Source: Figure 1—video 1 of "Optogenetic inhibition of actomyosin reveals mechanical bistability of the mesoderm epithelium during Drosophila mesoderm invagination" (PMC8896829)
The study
The authors build an optogenetic tool, Opto-Rho1DN, meant to inhibit Rho1 and so actomyosin in living Drosophila embryos, and use it at different stages of mesoderm folding.

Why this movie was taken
It is a basic test of the tool. The embryo, at late cellularization, carries both parts, supplied maternally. Left, magenta: CIBNpm-GFP, CIBN anchored to the plasma membrane. Right, green: CRY2-Rho1DN, dominant-negative Rho1 fused to mCherry and the blue-light-reactive protein CRY2. CRY2 and CIBN form a light-sensitive dimerization pair. The panels appear to show the same field. The 488 nm laser, which both stimulates and images GFP, is turned on at 00:00 (clock in mm:ss); mCherry is imaged with 561 nm. Spinning disk confocal, single plane near the apical side, 0.46 s per frame according to the methods. The last frame reads 00:30. The file opens with a title card; no scale bar is visible in the frames supplied, and whether frames before blue light are included is not known.

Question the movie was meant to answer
Does the distribution of CRY2-Rho1DN in the cells change under blue light, and if so, how and how soon?

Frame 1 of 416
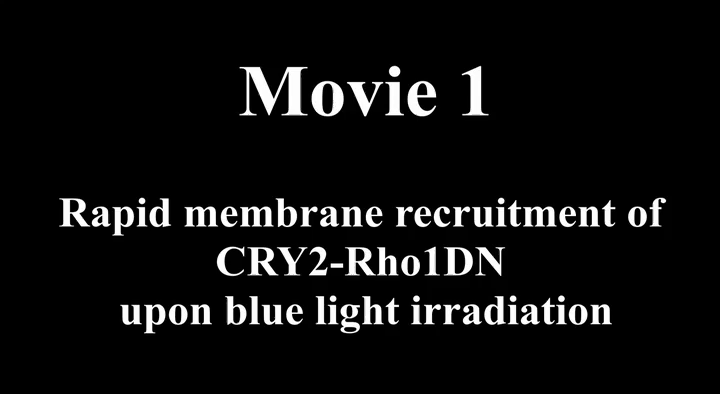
The system is the Drosophila embryo at late cellularization, when plasma membrane growing inward between the cortical nuclei has nearly finished dividing the syncytium into a single layer of tall cells. In this epithelium, earlier work shows that RhoGEFs at the cortex load Rho1 with GTP. Active Rho1 then drives Rok, which activates myosin II, and Diaphanous, which assembles actin; in ventral cells, the resulting apical contractility starts mesoderm folding. Dominant-negative Rho1 generally blocks this by tying up the GEFs, so it should work best at the membrane, where they act.

The tool makes that location depend on light. CIBNpm-GFP is the fixed anchor on the plasma membrane, and CRY2-Rho1DN should be mostly cytosolic in the dark. Blue light absorbed by CRY2's flavin changes its conformation so that it binds CIBN. Since a protein can diffuse across a cell this narrow in about a second, capture could take only seconds, probably limited by photoactivation and binding.

No cells are visible yet, so their starting state is unknown. The title card announces rapid membrane recruitment, but that is the authors' conclusion; the test is whether mCherry leaves the cytoplasm for the CIBN-marked cell outlines. Recruitment alone would not demonstrate Rho1 inhibition.

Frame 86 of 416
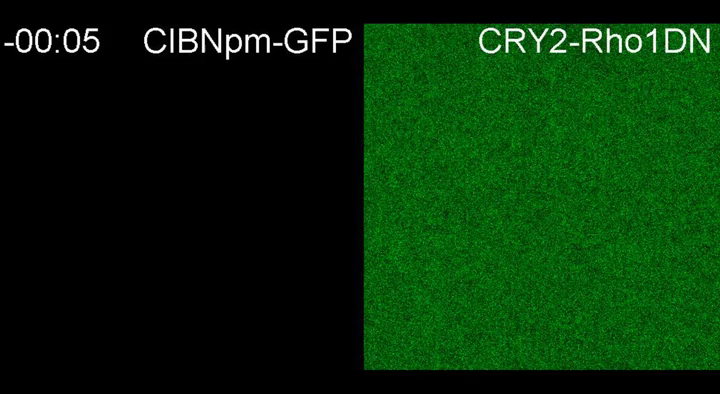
Five seconds before blue light, CRY2-Rho1DN is in its dark state and appears spread through the cytoplasm. Its mCherry signal is grainy but nearly even across the epithelium, with no network of cell outlines, as expected if CRY2 is not yet binding CIBN. Rho proteins normally reach membranes through a lipid tail, so this fusion probably lacks an effective one and depends on CIBN for membrane attachment. The 561 nm light used to see mCherry lies beyond the blue range that CRY2's flavin absorbs, so the cells can be observed without switching the tool on.

The dark CIBNpm-GFP panel means GFP is not being excited; the maternally supplied anchor should already be on the plasma membrane. This gives the test a true pre-light baseline. However, the noise could hide a weak membrane-bound pool, and an even distribution does not show that Rho1 signalling is unaffected in the dark.

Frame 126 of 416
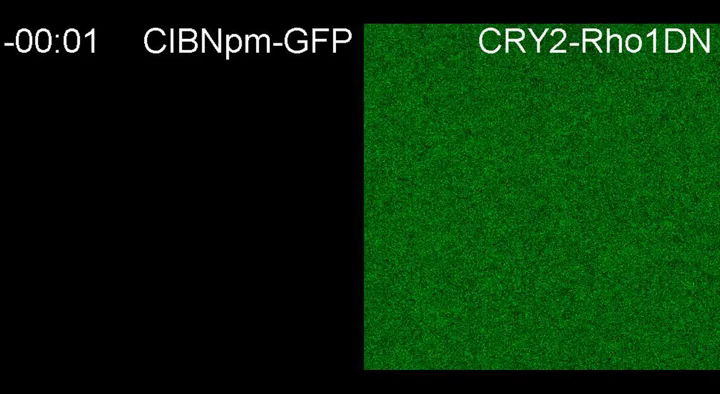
CRY2-Rho1DN stays in its dark state up to about a second before blue light. Its mCherry signal remains nearly even, with no cell outlines emerging, and the fine grain reshuffles from frame to frame, so it is noise rather than lasting protein clusters. That matters because CRY2 can also self-associate once photoactivated, and no such puncta appear here.

These four seconds of 561 nm imaging cause no visible recruitment, which supports the earlier point that this light can be used without noticeably switching on the tool. Individual molecules are probably still diffusing through the cytoplasm and meeting the membrane, but without binding CIBN for long enough to accumulate there. Because light-driven capture could itself take only seconds, this steady baseline is a useful control, although a small bound fraction could still be lost in the noise.

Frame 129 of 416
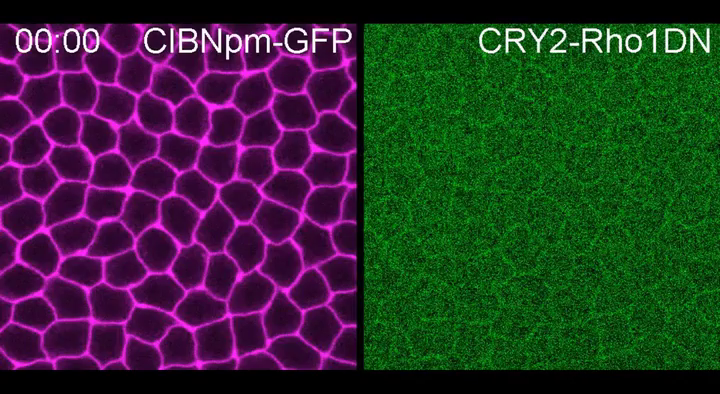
Blue light now starts the reaction, and CRY2-Rho1DN begins moving to the plasma membrane. In the first exposure, faint mCherry outlines emerge from the noise around essentially every cell, matching the CIBN-marked edges, while most of the signal remains inside the cells. Probably the CRY2 molecules already near the membrane are photoactivated and caught by CIBN first, with those deeper inside still to arrive. At roughly half a second per exposure, the onset is sub-second.

The outlines are weak enough that some GFP bleed-through could contribute. But the cytoplasm just inside each edge is already slightly poorer in mCherry than the cell centre, a difference absent before the light, and bleed-through from the anchor could not darken it. That points to true capture; a continued rise would confirm it.

CIBNpm-GFP lights up at once around every cell because 488 nm excites an anchor already in place. It is strongest where several cells meet, probably because more membrane is packed there. The cells are closely packed polygons with no obvious group of constricted apices, so binding sites are available all around each cell.

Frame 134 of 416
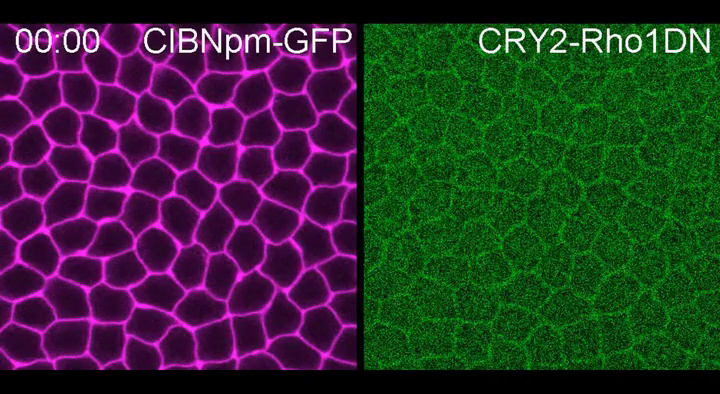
CIBN is now capturing CRY2-Rho1DN at the plasma membrane in cells across the whole field, still within the first second of blue light. Between one exposure and the next, about half a second, the mCherry signal goes from barely traceable lines to a nearly continuous network of cell outlines matching the CIBN pattern. CIBNpm-GFP itself does not brighten, so bleed-through, which should stay constant with it, cannot explain the rise; this settles most of the doubt in the last note.

Cells respond together, as expected if light reaches all of them at once and each draws on its own cytoplasmic pool. Much mCherry remains inside, so capture is probably incomplete, with molecules farther from the membrane still to be activated or to diffuse there. The signal follows the edges without obvious cytoplasmic puncta, favouring CIBN binding over CRY2 clustering. Cell shapes are unchanged, which says little about Rho1 inhibition, since actomyosin would need longer to respond.

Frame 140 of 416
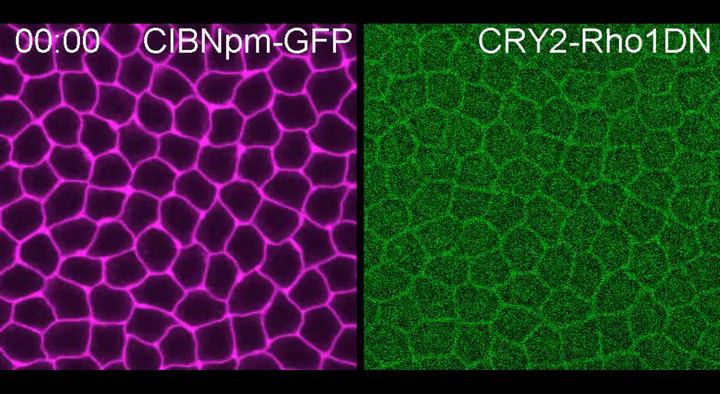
CRY2-Rho1DN keeps accumulating at the plasma membrane as more molecules in each cell bind CIBN, still within the first second of blue light. In one further exposure, about half a second, the mCherry outlines become clearer and more complete, and edges that were broken can now be followed around most cells. CIBNpm-GFP does not brighten, again pointing to capture rather than bleed-through.

The loss that true translocation requires is growing in the right place. Taken over all the cells, mCherry falls just inside the edges while the cell centres change much less, although noise hides this in any single cell. Plenty of mCherry remains inside, so capture has not finished. In cells this narrow, diffusion to the nearest side membrane should take only a fraction of a second, so the remaining delay probably reflects gradual CRY2 photoactivation and binding as well as travel.

The cells have not changed shape, leaving any effect on Rho1 and actomyosin untested.

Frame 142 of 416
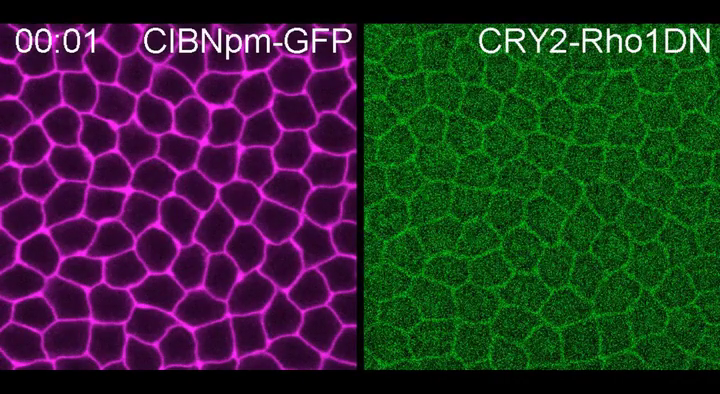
CIBN on the plasma membrane keeps collecting CRY2-Rho1DN as the clock reaches one second of blue light. One new exposure adds a modest step: mCherry outlines become more continuous, and several faint or broken edges now close around whole cells. Cell shapes stay the same and CIBNpm-GFP does not brighten, so the protein is moving onto a fixed membrane scaffold.

Averaged over the cells, mCherry just inside the edges falls again by a small amount while the centres do not, so the emptying is confined to cytoplasm close to the membrane. The cells remain well filled otherwise, which fits partial capture. These cells are also tall, and unbound protein from deeper cytoplasm could partly refill this near-apical plane.

Each outline contains the membranes of two neighbours, too close together to resolve, so it reports recruitment from both cells. Edges gain signal throughout the field, as expected if the dominant-negative protein is delivered all around each cell rather than to one contact.

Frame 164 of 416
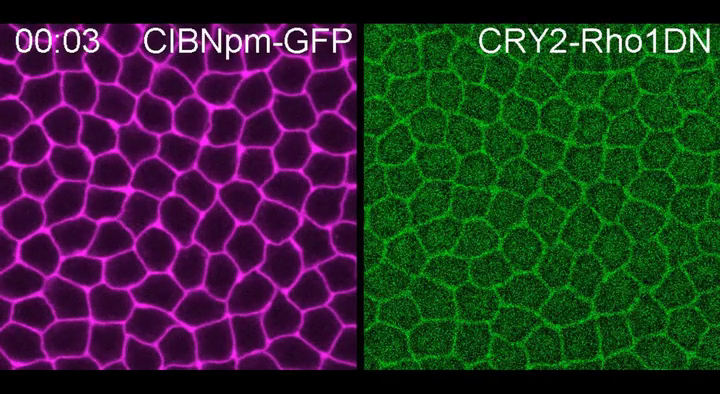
The cells keep transferring CRY2-Rho1DN to CIBN on the plasma membrane through the third second of blue light, now in small steps rather than the early jump. The mCherry outlines strengthen steadily until nearly every cell is enclosed, while CIBNpm-GFP dims by about one percent, probably from bleaching.

The cytoplasmic loss can now be seen by eye: in many cells the depleted zone just inside the membrane has deepened into a darker rim around a rounded interior that keeps its mCherry. Simple depletion beside the membrane should even out by diffusion within about a second in cells this narrow, so a lasting rim suggests two compartments. Probably the thin peripheral cytoplasm is being emptied, while the rounded pool is protein inside the nucleus, slowed by the nuclear envelope. Without a nuclear marker this is a guess.

Cell shapes hold, so this still shows delivery, not Rho1 inhibition.

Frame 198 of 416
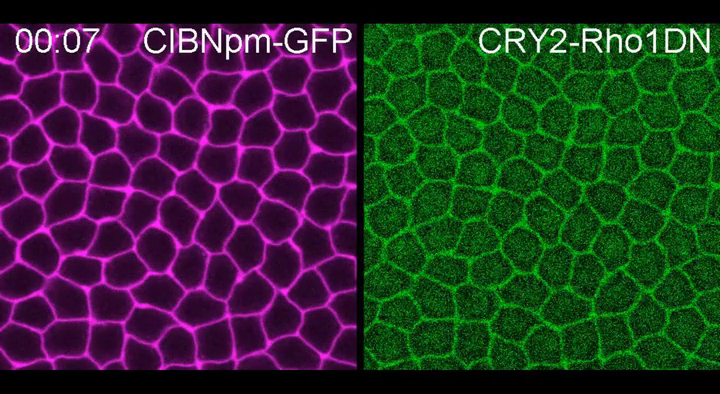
CIBN is still gathering CRY2-Rho1DN at the plasma membrane from three to seven seconds, but slowly: the mCherry outlines thicken and brighten gradually, with no jump like that of the first second. The fast phase probably used up nearby cytoplasmic protein, leaving the membrane to be fed by slower supplies such as deeper cytoplasm. CIBNpm-GFP holds steady.

Captured protein now stands out where several cells meet, as the anchor does. Recruitment therefore seems to follow the amount of CIBN-bearing membrane, with no sign of a preferred contact.

The rounded interior pool and its darker rim persist four seconds on, far longer than free diffusion should allow, which strengthens the nuclear reading. If the fusion uses the common CRY2 photolyase domain, it is roughly 100 kDa, large enough to leave through nuclear pores slowly. A nuclear marker would still be needed to prove this.

Cells keep their shapes, so Rho1 inhibition remains untested.

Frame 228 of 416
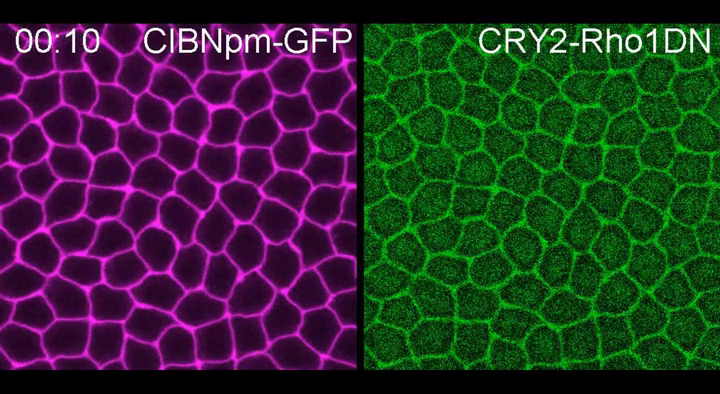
CIBN is still collecting CRY2-Rho1DN from seven to ten seconds, more slowly than before. The gain is too small to judge between neighbouring exposures, but averaged over the cells the mCherry outlines stand about ten percent higher above the cytoplasm beside them by the end. CIBNpm-GFP does not rise with them.

The dark rim inside the membrane becomes a little darker. If CIBN sites were full, unbound protein should remain in the cytoplasm beside them, so the cells are probably running short of freely available CRY2-Rho1DN rather than anchor. The mean mCherry signal of this plane hardly changes while the edges gain, so much of the new membrane protein could come from cytoplasm at the same level, though bleaching could hide some inflow from deeper. The rounded interior pool loses little over these three seconds, as expected if it is nuclear and leaks out slowly.

There is no net release from the membrane. In other embryos, CRY2 recruited to CIBN returned to the cytosol with a half-time of about nine minutes after the light went off (PMC4683098), and here the light continues. The cells keep their shapes; ten seconds of delivery does not yet test Rho1 inhibition.

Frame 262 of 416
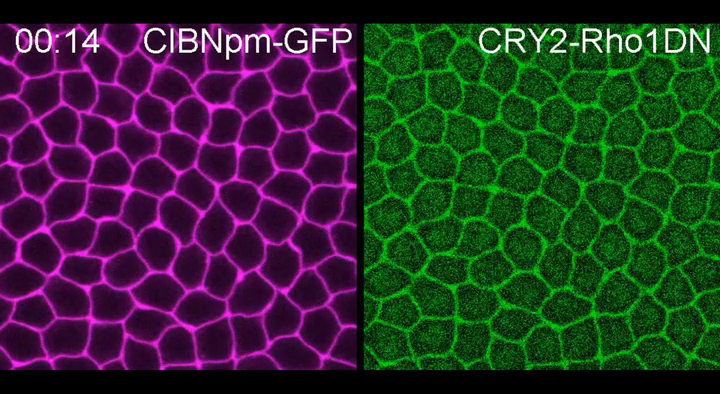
CRY2-Rho1DN continues to build up on the plasma membrane from ten to fourteen seconds. Neighbouring exposures differ by about as much as the noise, but across the interval the contrast between mCherry outlines and the cytoplasm beside them grows by about another ten percent in the cells as a whole, while CIBNpm-GFP does not brighten. Early capture was fast, and this slow supply follows it.

The dark rim inside the membrane persists. Individual CRY2-CIBN pairs may still separate, but under continuous light released molecules would probably be recaptured quickly, keeping the free cytoplasmic pool low. The rounded interior pool shows no measurable loss over these four seconds, so any export from the presumed nuclei is slow. The slow gain could instead reflect gradual capture of the remaining cytoplasmic protein, or supply from deeper in these tall cells.

Cells keep their neighbours and overall shapes. Even if the membrane-bound protein is already tying up GEFs, existing Rho1-GTP and phosphorylated myosin would still have to be turned off before contractility fell.

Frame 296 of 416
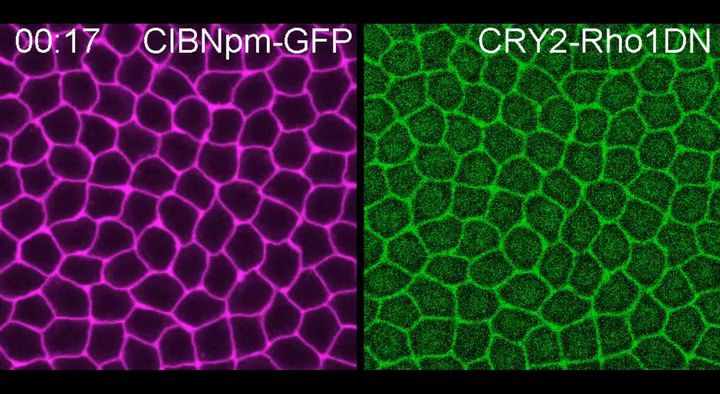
CIBN gains CRY2-Rho1DN more slowly between fourteen and seventeen seconds, but it still gains. The mCherry outlines change only within the noise from one exposure to the next, yet over the interval their contrast with the neighbouring cytoplasm rises by about five percent, while CIBNpm-GFP does not brighten. Capture still outruns release, and the membrane is approaching balance rather than sitting at it.

The rounded interior pool remains, with its darker rim; both fade slightly by a similar amount, so the step between them is unchanged. Blue light should reach CRY2 in the interior too, but if this pool is nuclear, the photoactivated protein has no CIBN to bind until it is exported. CRY2 can form clusters without a partner in other cells, especially when concentrated; no obvious lasting puncta stand out here, either inside or along the edges, though small ones could be lost in the grain.

Cells keep their neighbours and shapes, so the movie still shows delivery of the dominant-negative protein, not its effect on Rho1.

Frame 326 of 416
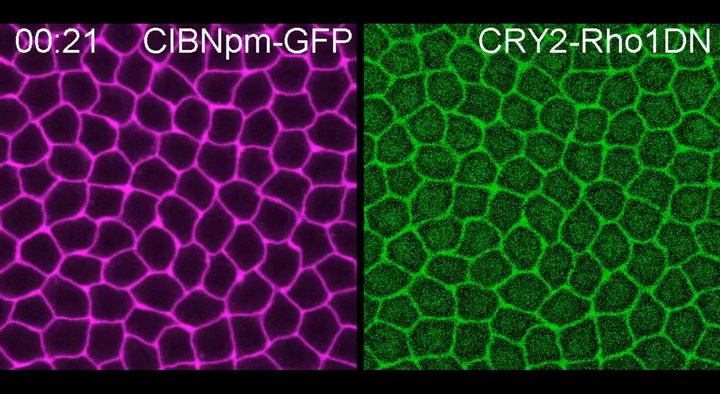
CRY2-Rho1DN is still being added to the plasma membrane between seventeen and twenty-one seconds, at about the same slow rate as in the last few seconds. The rise, about four percent in outline contrast, emerges only when many cells and exposures are taken together. CIBNpm-GFP does not share it. The mCherry outlines do not fade, so neither net release nor bleaching outweighs capture, and membrane uptake is not removing the complex fast enough to see.

The rounded interior pool and its darker rim also persist. Because the mCherry signal was nearly even before blue light, with no difference between these two zones, the presumed nuclei probably held the fusion at a concentration similar to the cytoplasm's; light then emptied mainly the compartment with direct access to CIBN. That contrast supports the nuclear reading, still without a marker to confirm it.

Cells keep their shapes and neighbours, so any effect on Rho1 and contractility remains unseen.

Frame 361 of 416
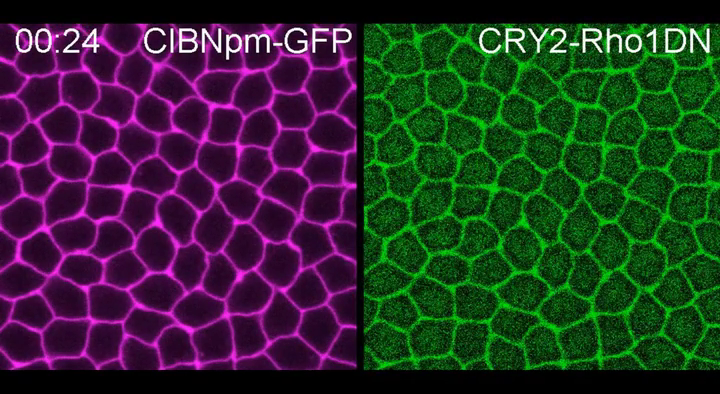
CRY2-Rho1DN is coming closer to a steady distribution from twenty-one to twenty-four seconds. CIBN still gains a little, about three percent in outline contrast, which is hidden by the flicker between exposures. There is no sign of net release or obvious clustering, while CIBNpm-GFP fades very slightly.

The rounded interior pool also persists inside its darker rim, which helps exclude one alternative. If the leftover signal were simply fusion that cannot bind CIBN, or free mCherry cut from it, it should spread through the cytoplasm and fill the rim as well. Something must keep it apart, and the nuclear envelope remains the likeliest barrier, though no marker confirms it.

Cells keep their neighbours and overall shapes. Cells at this stage may have little apical tension to lose, so even effective Rho1 inhibition might not show here; myosin or a folding embryo would be a better readout.

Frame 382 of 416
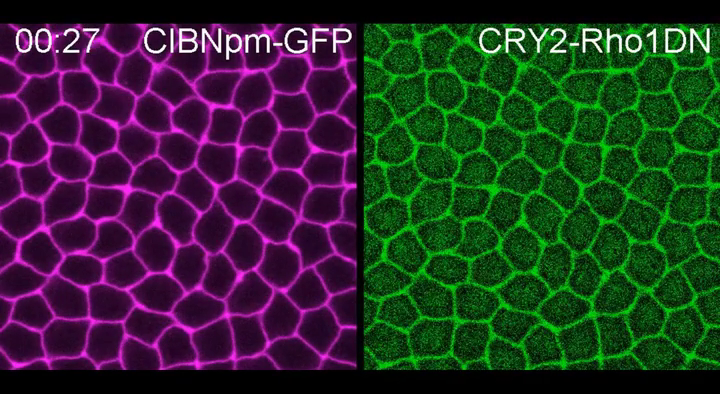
CRY2-Rho1DN is close to balance between twenty-four and twenty-seven seconds. CIBN still holds it around every cell, and the outlines gain only about one percent, so capture now barely exceeds release and the supply of free protein has probably become very small.

The rounded interior pool is largely intact. It fades very slightly, but bleaching could account for that, so a small leak cannot be separated from it. If the pool is nuclear, its export probably takes a minute or more, which would make the nuclei a slow reserve, feeding more dominant-negative protein to the membrane long after the first capture. Size may not be the only thing holding it back: in fly neuroblasts the RhoGEF Pebble sits in interphase nuclei (PMC10238489), and dominant-negative Rho1 could be retained there by binding it. That is a guess this movie cannot test.

Cell edges waver slightly, but no cell constricts, spreads or changes neighbours, so Rho1 inhibition remains unseen.

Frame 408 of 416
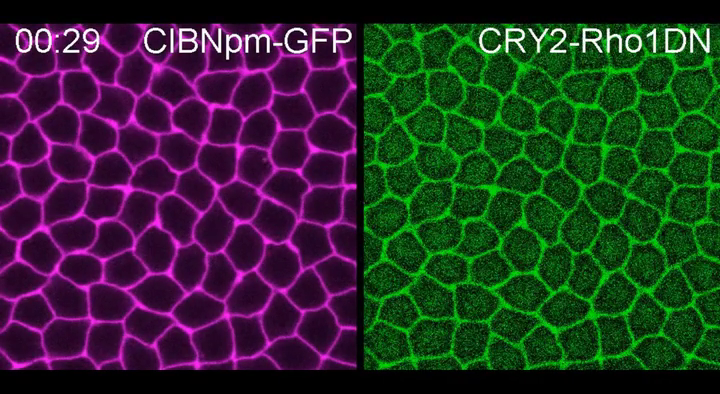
CRY2-Rho1DN is nearly in balance from twenty-seven to twenty-nine seconds: CIBN holds it around every cell, the rounded interior pool keeps its darker rim, and any further gain at the outlines is about one percent. There is no net release and no obvious clustering.

With the recording almost over, the cells have answered the movie's question. Blue light moves the dominant-negative protein from cytoplasm to plasma membrane, beginning within the first half second. Half of the present outline contrast was reached in two to three seconds and three quarters in about ten; the rest took most of the recording. A substantial interior pool stays behind, probably in nuclei: at this stage they are large and sit close beneath the apical surface, so a near-apical plane could cut through them.

Because most of the delivery takes only seconds, a response lasting minutes in a folding embryo would more likely reflect the time Rho1 and myosin need to shut down. These cells keep their shapes and neighbours, so that inhibition must be shown elsewhere.

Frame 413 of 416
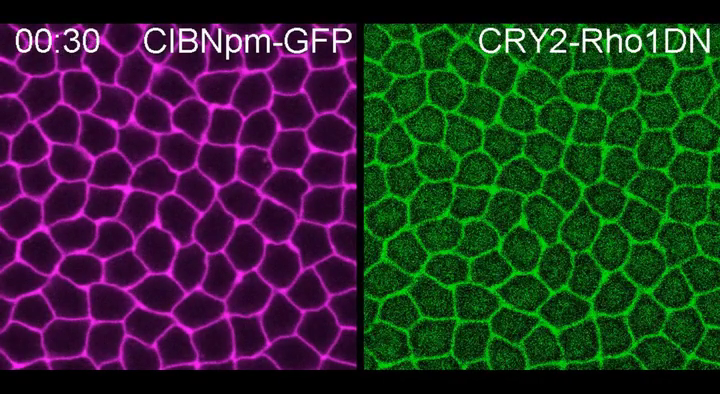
CRY2-Rho1DN ends the recording close to balance. CIBN holds it around every cell at thirty seconds of blue light, and the last exposure adds no change beyond the flicker. The membrane gained protein ever more slowly on the way here, so this is a levelling curve rather than a long plateau.

The anchor helps exclude another source for the rounded interior pool. If that mCherry were protein captured on the apical membrane just above this plane, CIBNpm-GFP should show a matching glow inside the cells, but it falls off steadily from the edges to the cell centres. The pool is therefore probably not bound to CIBN, which fits protein shut inside nuclei, though still without a marker.

Because the light never goes off, the movie does not test how quickly the complex would release. A single plane also leaves capture on the apical and deeper membranes unseen. The tracked cells keep their neighbours, and their outlines enclose the same area to within about six percent, so what is shown is rapid delivery of dominant-negative Rho1, with its effect on myosin left to other experiments.

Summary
In this late-cellularization epithelium, CIBNpm-GFP is a fixed anchor on the plasma membrane, and CRY2-Rho1DN binds it once blue light activates CRY2. For about five seconds before blue light, the mCherry signal was nearly even, with no cell outlines, so 561 nm imaging caused no visible recruitment. At 00:00, CIBN appeared around every cell, and faint mCherry outlines emerged in the same exposure. They became a nearly continuous network within the first second, then strengthened ever more slowly. The cytoplasm just inside the membrane began to empty at once, and by three to seven seconds a depleted rim was plain around a rounded interior pool that kept its mCherry.

There was no early plateau. Measured against the cytoplasm beside them, the outlines reached half of their final contrast in two to three seconds, about 70 percent at seven, 78 percent at ten and 94 percent at twenty-one, and were nearly level by 00:30. The cells kept their neighbours and nearly constant areas. The movie shows delivery of dominant-negative Rho1, not Rho1 inhibition.

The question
Yes. Under blue light, CRY2-Rho1DN shifts from a diffuse distribution to the plasma membrane, matching CIBN around every cell. Recruitment is detectable within the first half-second exposure, obvious within a second or two, and continues with slowing gain for most of the thirty seconds. The movie answers this clearly: frames 86 and 126 give the dark baseline, 129 to 142 the onset, 164 and 198 the growing outlines and peripheral depletion, and 228 to 413 the slow approach to balance. CIBNpm-GFP fades by about a tenth while the mCherry outlines rise more than fourfold in contrast after the first exposure, which rules out bleed-through as the main cause. The recruited fraction remains uncertain, because display intensities from one noisy plane are not protein amounts. Reversal was not tested here; with a related CRY2 fusion it had a half-time of about nine minutes in the dark (PMC4683098).

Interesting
1. A rounded interior pool persists for 30 seconds inside a depleted rim. It is probably nuclear protein without access to CIBN; I am fairly confident, but there is no marker. A companion movie with myosin-GFP, which is absent from nuclei, also shows rounded mCherry pools, but its two channels do not line up well enough to prove the match. Image with a far-red nuclear marker, or add a nuclear export signal to the fusion and see whether the pool disappears.

2. Capture has a fast phase and a slow one: roughly a third of the gain comes within the first second and the rest with a time constant of about ten seconds. I am confident that one simple exponential does not fit, but the source of the slow phase is a guess. Mean mCherry in this plane stays nearly constant after the first second, so loss from the cell interiors could supply much of it, but bleaching could hide export or inflow from deeper cytoplasm. Measure membrane, rim and interior intensity over minutes at several depths, and photobleach the interior pool to see whether late gain falls.

3. CIBN and captured CRY2-Rho1DN are strongest where several cells meet, about 1.6 and 1.4 times their level along edges at this resolution. This could be simply packed membrane, which is likelier, or a real concentration that doses vertices more strongly. I am confident of the pattern, not its cause. Compare with a neutral membrane marker at higher resolution.

